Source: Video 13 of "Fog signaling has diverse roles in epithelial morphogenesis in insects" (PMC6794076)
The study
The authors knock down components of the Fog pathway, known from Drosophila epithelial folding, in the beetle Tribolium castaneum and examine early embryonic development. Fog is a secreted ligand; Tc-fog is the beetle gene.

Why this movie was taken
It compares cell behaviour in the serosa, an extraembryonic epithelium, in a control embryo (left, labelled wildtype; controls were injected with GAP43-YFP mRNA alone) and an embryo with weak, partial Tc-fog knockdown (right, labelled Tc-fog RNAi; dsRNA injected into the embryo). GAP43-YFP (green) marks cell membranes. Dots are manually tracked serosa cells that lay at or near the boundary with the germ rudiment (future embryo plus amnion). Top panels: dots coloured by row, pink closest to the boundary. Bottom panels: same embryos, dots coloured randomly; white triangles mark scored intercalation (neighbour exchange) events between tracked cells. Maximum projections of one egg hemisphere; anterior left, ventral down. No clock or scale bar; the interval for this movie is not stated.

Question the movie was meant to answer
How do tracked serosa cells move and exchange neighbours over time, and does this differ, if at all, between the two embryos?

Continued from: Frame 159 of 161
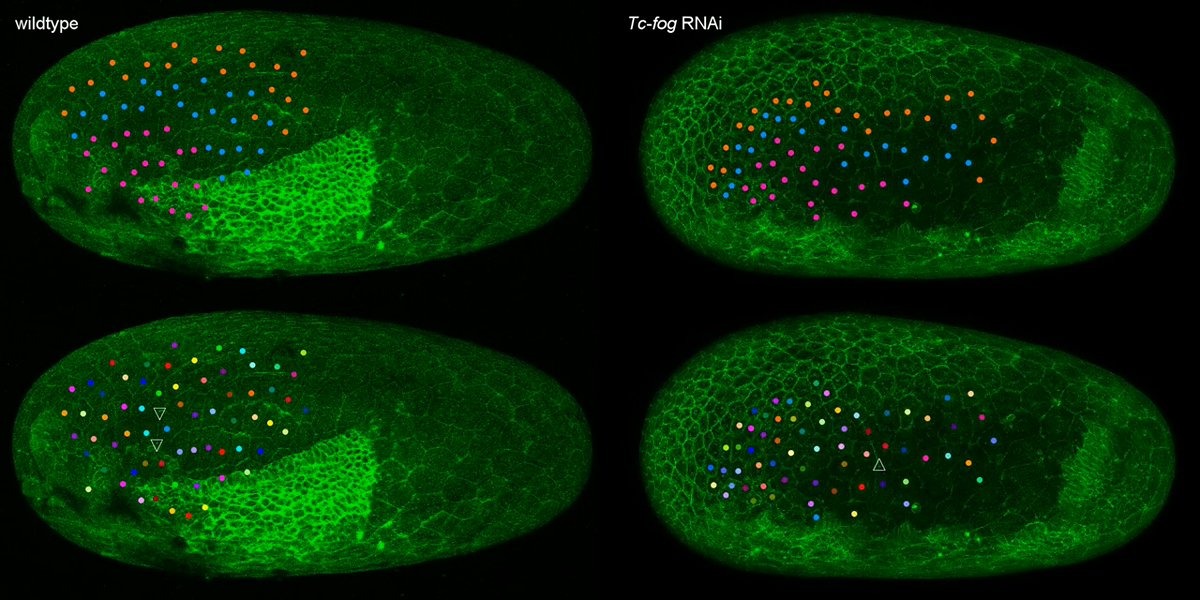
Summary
The serosa, an extraembryonic epithelium, spreads over the condensing germ rudiment, then closes a shrinking ventral window. Its cells flatten and exchange neighbours while a posterior amniotic fold carries the border around the egg. An actomyosin cable probably tightens the rim, as shown in other Tribolium embryos (PMC7645651), but no reporter for one is present here.

Both embryos begin with orderly three-row bands (frame 1). Germ rudiment cells divide without the serosa, from about frame 14 in the control and mostly after 21 in the knockdown. The control indents posteriorly by 42, folds deeply by 63, stretches serosa around the pole by 72, and leaves a short ventral window by 81 and a small gap near the head by 102.

The knockdown forms a bulge with a cleft dorsal to it from about 54–63; the cleft extends into a lateral ridge after 75. Its rim rounds the pole only at 93–99, and the window seals at about 132–135. Its inner tissue keeps shifting under a nearly still serosa to the end; the control recording stops at 147. Partial Tc-fog loss is therefore associated with misshapen folding and late serosal advance, not an absence of either.

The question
Partly answered. In both embryos tracked cells first spread posteriorly and ventrally; the border row's posterior end then turns back anteriorly with the closing window (control after 75, knockdown after about 99). They swap neighbours locally and keep recognizable row order (frames 1, 42, 81, 123). The control spreads earlier and evenly. The knockdown stays crowded near the head and sparse posteriorly. Exchange marks peak at about 30–36 in the control near 66–78, as its border moves fastest. The knockdown peaks earlier, at about 25–30 near 45–63, then rises again to about 17 at 111–114. Separate lasting marks are similar in number, roughly ninety each. Tc-fog knockdown thus does not prevent intercalation; its timing and distribution differ. Whether its rate differs is unresolved: there is one embryo each, stages are unmatched, the interval is unknown, and overlapping marks make totals approximate.

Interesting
1. Knockdown serosa cells flatten unevenly: at frame 159 anterior cells remain small, strongly outlined and, in sections of the same embryo, apparently thicker, while posterior ones are large and faint. Tracked cells end about 1.6 times farther apart posteriorly than anteriorly; the control's are nearly even. Fog may promote flattening, or late folding may pull less on anterior cells. The pattern is fairly certain, the cause is not. Measure cell area and height in stage-matched embryos, and compare serosa-less or laser-cut embryos to separate signal from pull.

2. The knockdown's posterior cleft is deep by about 63, yet serosa rounds the pole only at 93–99; in the control the two follow within about ten frames. Slow serosal flattening may hold the fold back even when inward bending starts. Moderately sure, though the posterior hole may indicate injury. Image myosin, cut the border or serosa, and repeat in undamaged embryos.

3. The knockdown's inner small-cell field swings in position and outline (frames 123–159) beneath nearly still serosa; the control's moves little up to 147, when its recording ends. Normal germband and yolk pulsation (PMC6047830) could explain this, as could poor anchorage. The motion is clear, tissue identity uncertain. Record controls for longer after closure, with amnion and serosa markers, and track yolk movement.

